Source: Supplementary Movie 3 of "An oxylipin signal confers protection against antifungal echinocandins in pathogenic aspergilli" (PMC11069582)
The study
The authors grow the mould Aspergillus fumigatus with echinocandins, drugs that inhibit beta-1,3-glucan synthase and so cell wall synthesis, with or without 5,8-diHODE, an oxylipin (signalling lipid) the fungus makes itself, and follow growth by time-lapse microscopy.

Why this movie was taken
It is the drug-only condition in a set of four (vehicle only, oxylipin only, drug only, drug plus oxylipin). Wild-type strain Af293 conidia (asexual spores) were placed in liquid YMM medium in a 96-well plate at 37 °C with 1 µg/mL caspofungin (an echinocandin) plus 1% ethanol, the solvent control for the oxylipin. Single panel, phase microscopy, 10X objective, greyscale; there is no fluorescent marker or stain. Images were taken every 15 min for 21 h, from 3 h to 24 h after inoculation. Scale bar 100 µm.

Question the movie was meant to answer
With caspofungin present and no added oxylipin, what happens to individual conidia over 24 h: whether and when they germinate, how they grow, what shape they take, and whether their fates differ?

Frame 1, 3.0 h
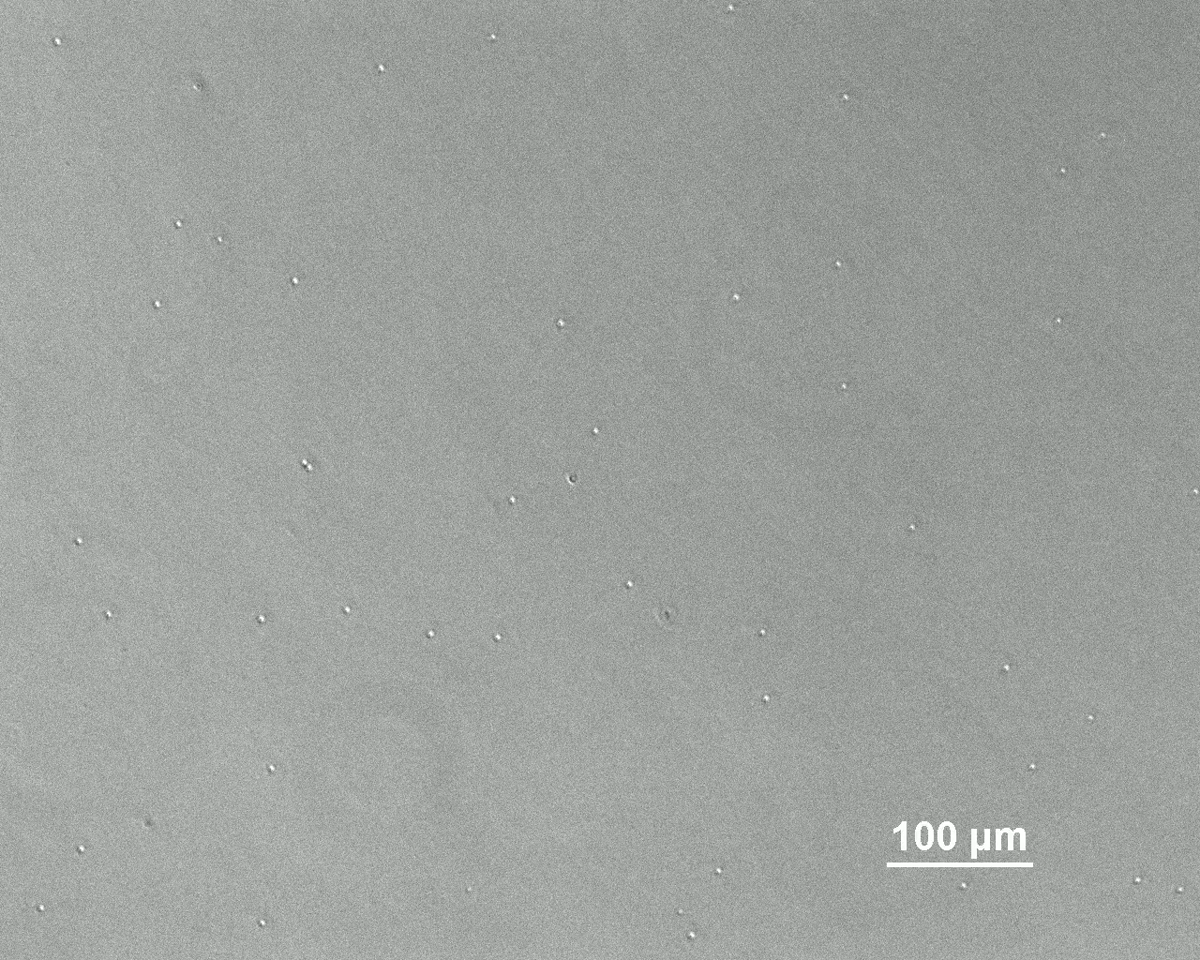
Each bright, compact dot is an *Aspergillus fumigatus* conidium, a dormant, single-celled spore whose contrast here comes only from how it refracts light. In rich, warm medium a conidium normally breaks dormancy, takes up water and swells isotropically, then fixes a polarity site and pushes out a germ tube that extends at its tip and branches into a hyphal colony. Tip growth needs vesicles to deliver membrane and wall enzymes to the apex, where beta-1,3-glucan synthase spins out the glucan that, crosslinked to chitin and other polymers, lets new wall withstand turgor. Caspofungin blocks that synthase, and in other work it typically makes Aspergillus tips burst and hyphae grow stunted and highly branched rather than killing every cell. The movie therefore asks how each spore copes when it must build new wall with little glucan and no added oxylipin.

At 3 h the roughly 40 conidia are still round, a few micrometres across, without a visible germ tube, and mostly solitary apart from one touching pair, so individual fates should be traceable. They are probably in dormancy exit or early swelling, but at 10X a small size increase cannot be resolved, and viability cannot be judged. Since little new wall has been needed yet, the absence of drug damage is uninformative.

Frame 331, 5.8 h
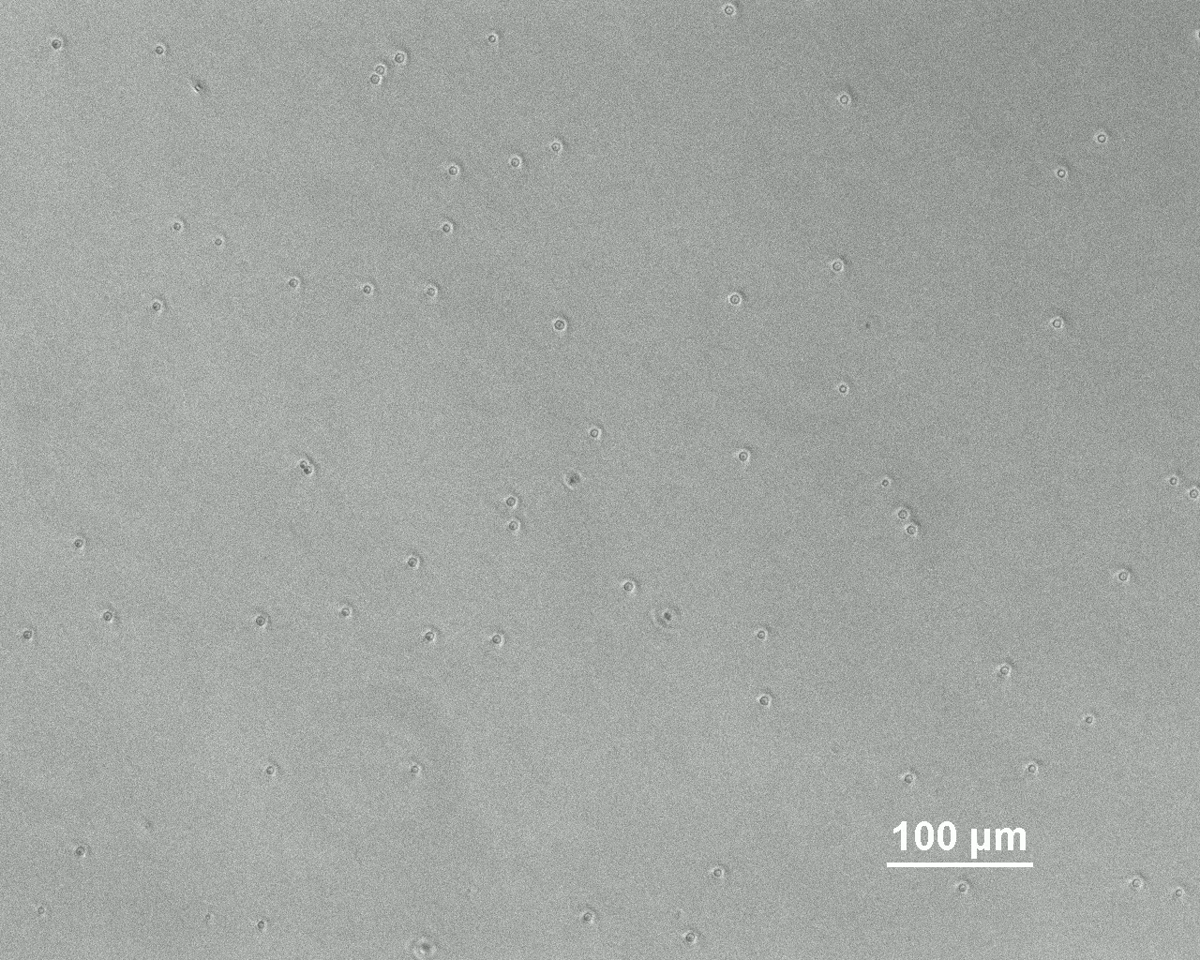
The conidia are probably leaving dormancy and swelling isotropically. Between about 3.5 and 4.4 h they lose their sharp brightness, and by 5.8 h most show a broader, round outline with a darker interior. Water uptake would dilute the dense, highly refractive spore contents and produce this change as the wall loosens and expands. A focus shift could also turn dots into rings, and because the whole field changed together, I would not measure growth from this alone. The spores are uneven, with a few still small and faint, so some may be swelling late or not at all.

No conidium shows a clear germ tube or has visibly burst. Caspofungin has therefore not produced obvious lysis, perhaps because the existing spore wall still carries most of the turgor; polar tip growth will be the harder test.

The field now holds roughly 55 to 60 conidia. Newcomers appear in empty areas or beside residents, so they have most likely settled out of the medium; *Aspergillus* conidia do not multiply by dividing into separate spores.

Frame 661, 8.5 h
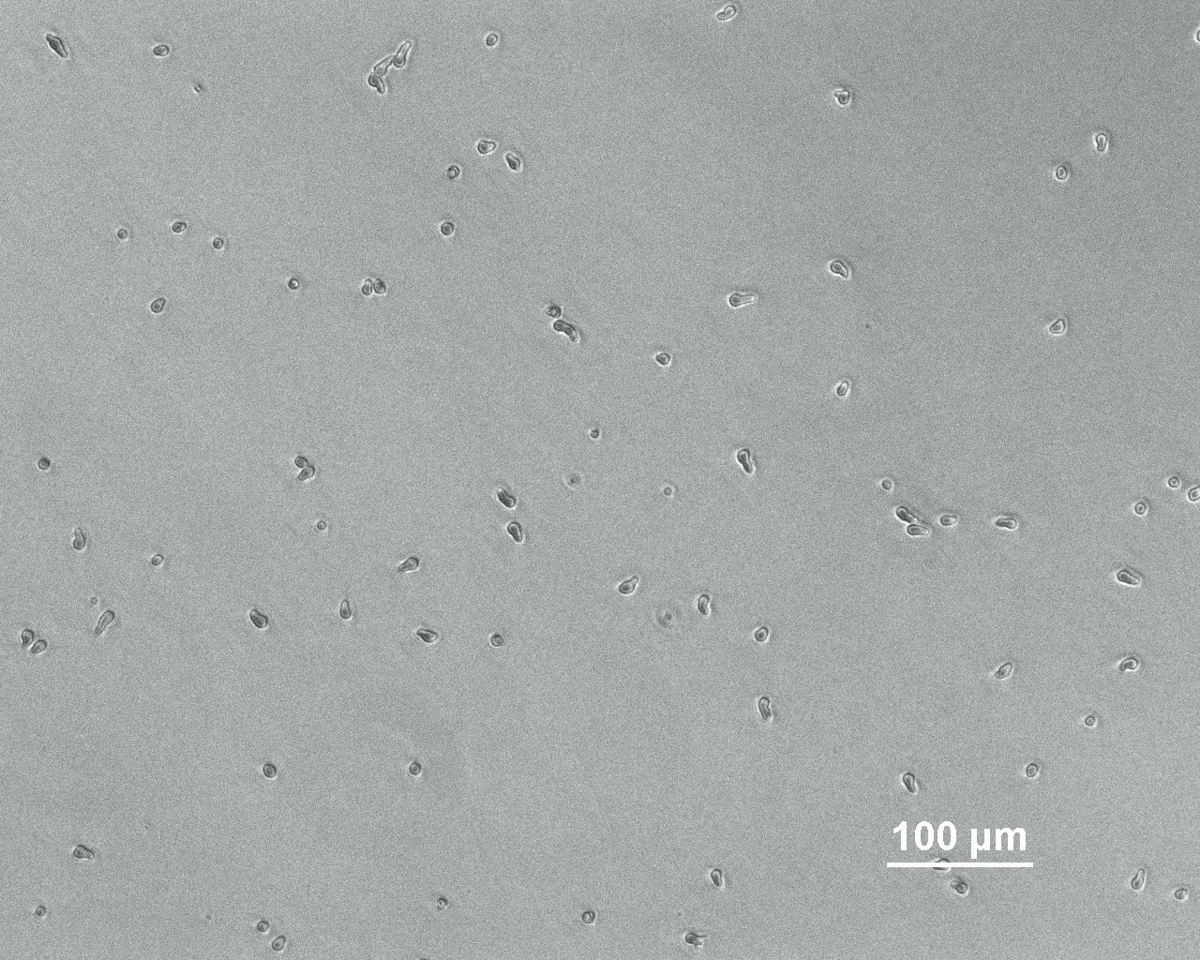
Most conidia have now germinated: they have broken symmetry and begun building wall at one site, so caspofungin has not blocked polarity establishment. The first clear elongation comes at about 7.1 to 7.6 h; by 8.5 h well over half are pear- or club-shaped, the longest about 20 µm including the spore body. Beforehand the cells grow rounder and fuller, which supports the earlier reading of swelling. In other work, Cdc42-type GTPases and actin direct secretory vesicles to such a site. With glucan synthesis inhibited, the new wall probably relies on chitin, other polymers and residual glucan.

The germ tubes are short and broad, often nearly as wide as the spore. In the vehicle movie the germ tubes look no narrower at this age, but the germlings are already about 40% longer. The stubbiness therefore fits slow or slightly later extension better than a tip wall that bulges.

Timing differs: some spores remain round, a few still small. Settling continues, and some late arrivals already elongate, so they probably swelled in suspension. No tip has clearly burst.

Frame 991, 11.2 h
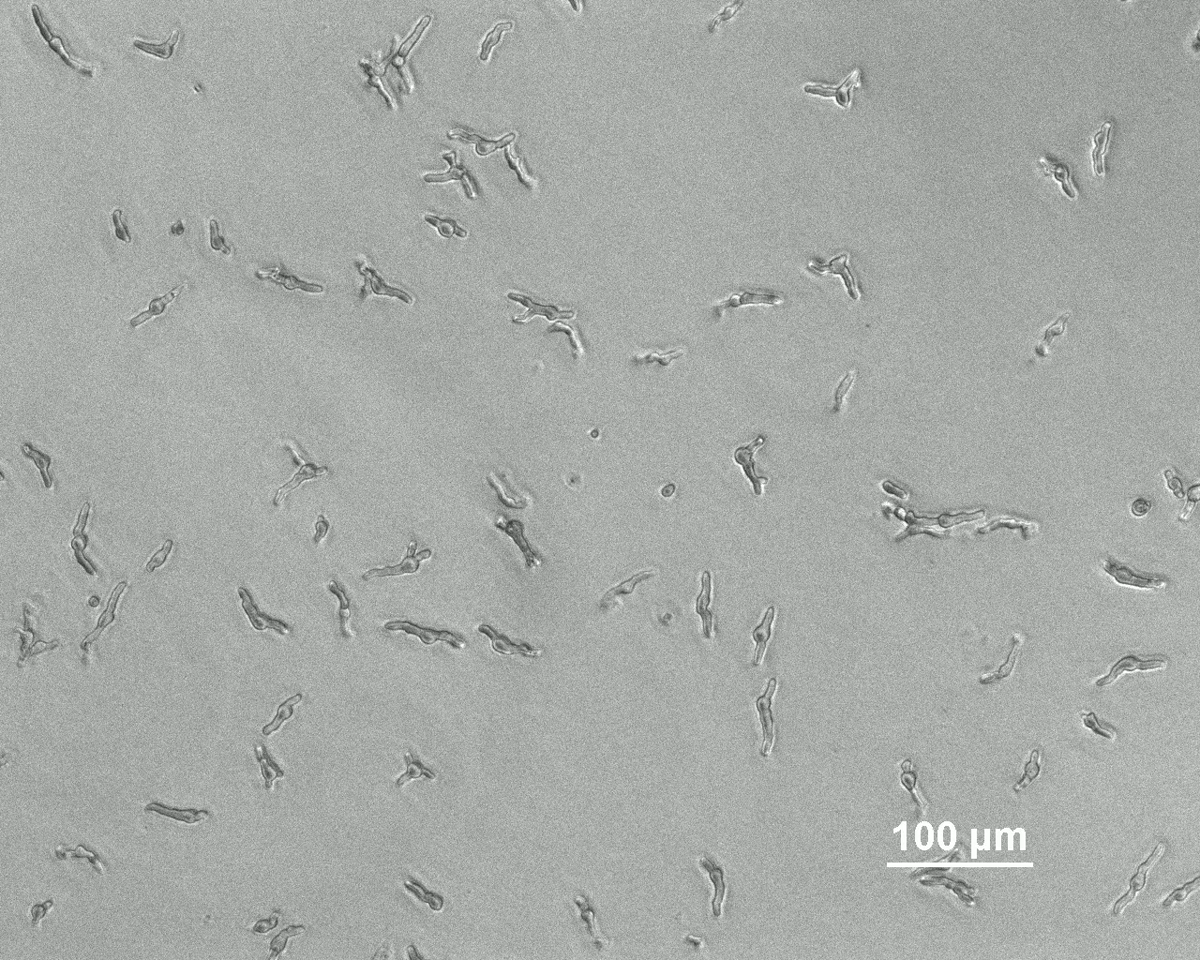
The germlings now sustain polarised growth and add a second axis, but some begin to burst. Nearly all conidia carry germ tubes, and from about 9.4 h many send out a second, often opposite the first; a few have three arms. The longest span about 60 µm, and one spore still round near 9 h spans almost 50 µm by 11.2 h. Extension is slowed rather than blocked: at 10 h these germlings are about half as long as those in the vehicle movie.

Fates diverge because weakened cells give way. Between about 10.25 and 11.2 h roughly ten germlings lose their refractile contents within a single 15-min interval and stop. One extends steadily to about 40 µm by 10.25 h; by 10.5 h it is pale, with a lump of material at one tip and a detached puff just beyond, and it does not change again. This is most likely tip lysis, turgor driving cytoplasm through a glucan-poor apex, as seen in other work with caspofungin (PMC4576100). Whole germlings empty, probably because no sealed septum yet divides them. No germling in the vehicle movie empties this way. Vehicle tips do turn pale when they grow out of focus, so fading of a tip alone is not lysis.

One barely germinated spore darkens and shrinks from about 10 h, probably dead, while a few small spores stay ungerminated.

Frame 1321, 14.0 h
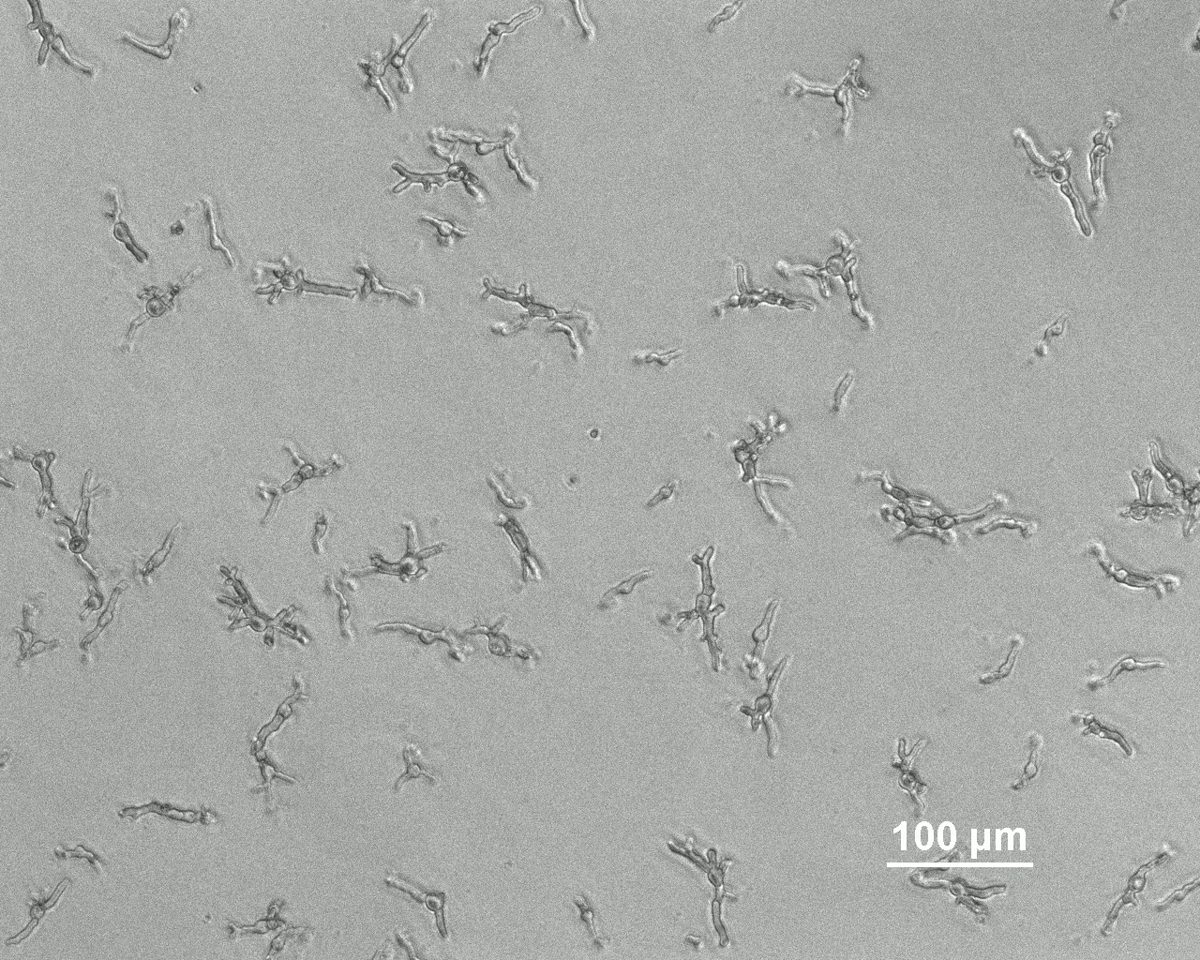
Bursting now peaks, and the germlings that survive it shift from elongating to making new growth sites. Sudden emptying of whole germlings or single arms is most frequent between about 12 and 13.5 h, often with material left at the tip. The surviving germlings put out short, stubby branches along their tubes and around the spore body from about 12.2 h; one simple bent germling becomes a comb of side branches by 14.0 h without emptying first, so branching does not require prior lysis. Stalled or damaged tips probably release vesicles and polarity proteins to new sites, and a compensatory wall-stress response could contribute.

Damage is now often confined to part of a germling. In one, the first tube is already pale and grainy, the opposite tube loses its contents between 12.0 and 12.25 h, yet the spore body stays dark and sprouts from about 12.75 h. In another, one arm empties at 12.0 h with a sharp border at the spore body, and the rest empties only at 13.0 h. Sealed septa would explain both, as septa limit echinocandin damage in other work (PMC8376064), though none is clearly seen here.

One germling more than doubles its span, to about 85 µm, while emptied ones do not extend at all. Two spores still round at 11.2 h have germinated, whereas the shrunken one remains inert.

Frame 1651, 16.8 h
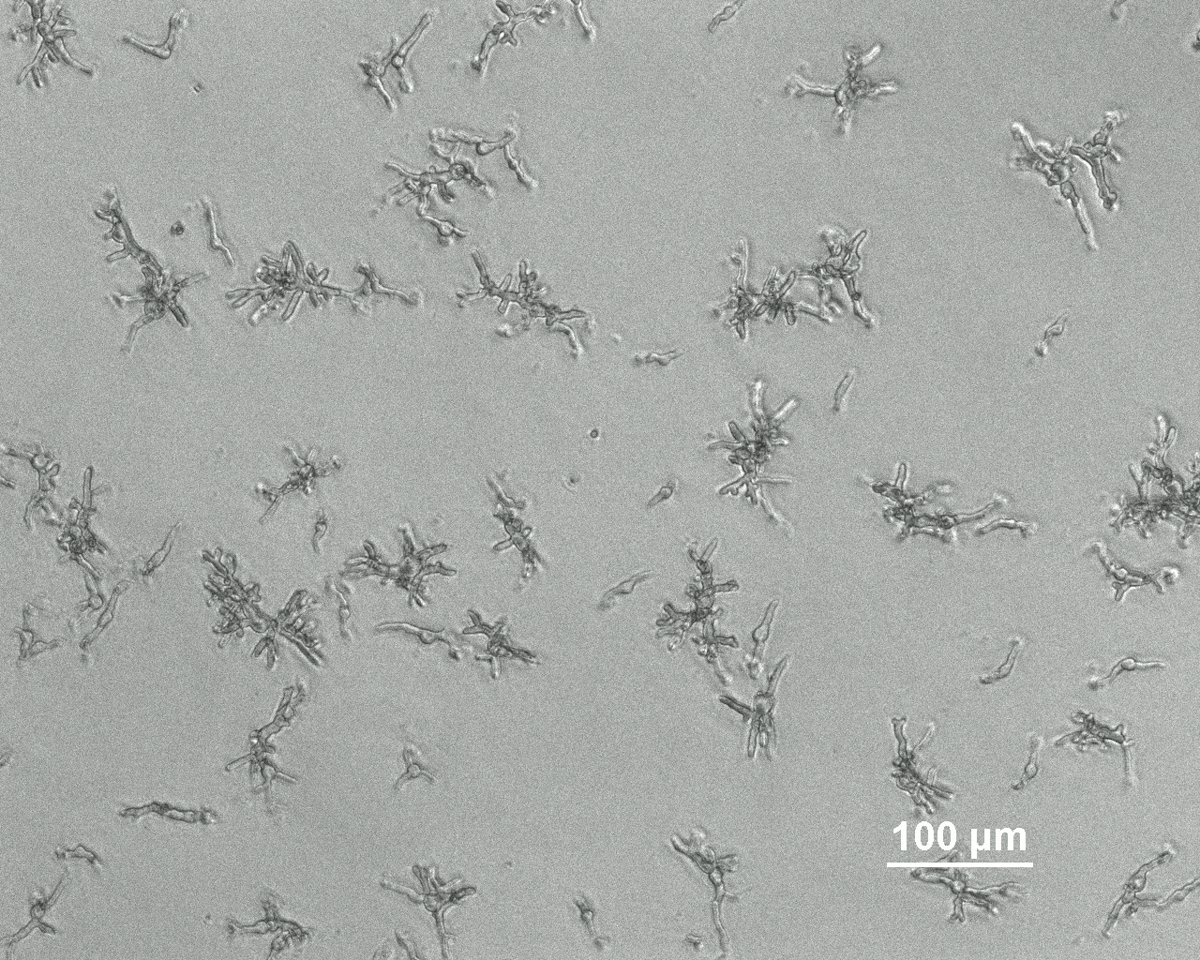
The surviving germlings are now building compact, hyperbranched microcolonies: growth continues, but as many short branches instead of a few long leading hyphae. The comb-like germling fills both flanks with stubby side branches, most only about 10-25 µm long, while its overall span rises only from about 80 to 115 µm. In the vehicle movie long hyphae already cover most of the field by this time, so the compact form belongs to the caspofungin condition. Each apex probably stalls early, and polarity starts again further back; loss of apical dominance could do the same without lysis.

The damaged germling strengthens the case for compartmental survival. Its emptied arms do not lengthen, yet from about 14.9 h its spore body carries dense new branches, consistent with intact cytoplasm behind a sealed septum.

Sudden emptying becomes much rarer in this interval, so the branches now being made seem to withstand turgor better, probably with more chitin in their walls. The germlings that emptied earlier stay exactly as they were, including a larger pair of touching germlings that looks like one forked cell. Others, such as two simple germlings, only now branch profusely, so a pause without emptying is not final.

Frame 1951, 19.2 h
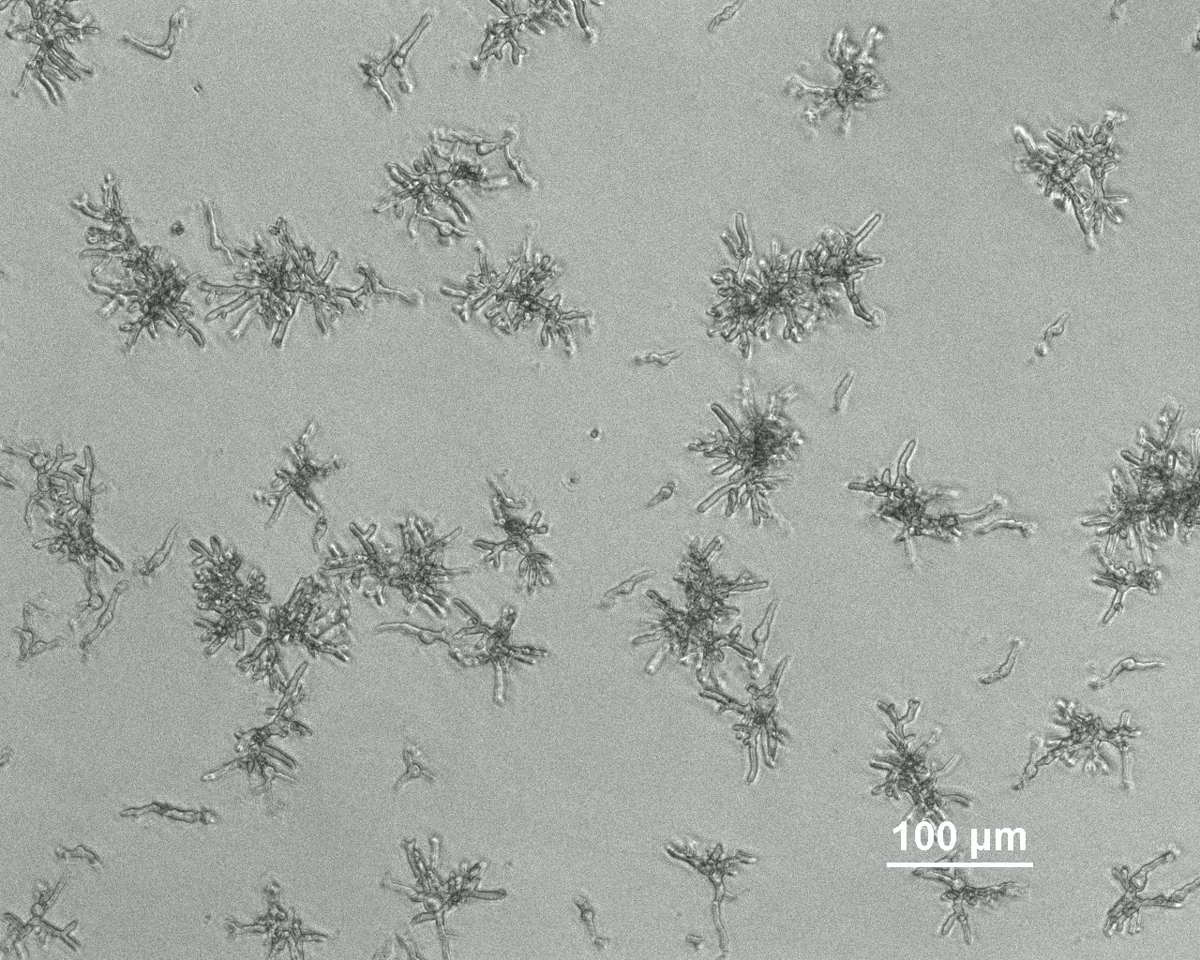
The surviving microcolonies keep multiplying apices, thickening into dense rosettes without establishing long leading hyphae. The isolated rosette near the centre widens only from about 60 to 75 µm while new branches fill its gaps, and its core darkens, probably because hyphae overlap in depth. Tip extension is slow but not blocked: some branches in the upper-left rosette lengthen steadily outward, adding roughly 10-20 µm in 2.4 h. Intact compartments probably supply wall material to many competing tips, each limited by scarce beta-1,3-glucan. The comb-like germling now touches its neighbour, but contact does not show fusion.

The split in fates persists and follows the earlier bursting. The short, sparsely branched germlings and the larger forked pair that emptied earlier remain pale and unchanged. Their outlines persist because the wall outlasts the contents, so a clean outline is no sign of life; most are probably dead, though a viability marker would be needed to exclude a sealed living compartment. Sudden emptying is almost absent in this interval. A few sparsely branched germlings, including one beside the large colony at the field edge, now add branches, so slow starters that kept their contents are still joining the growing group.

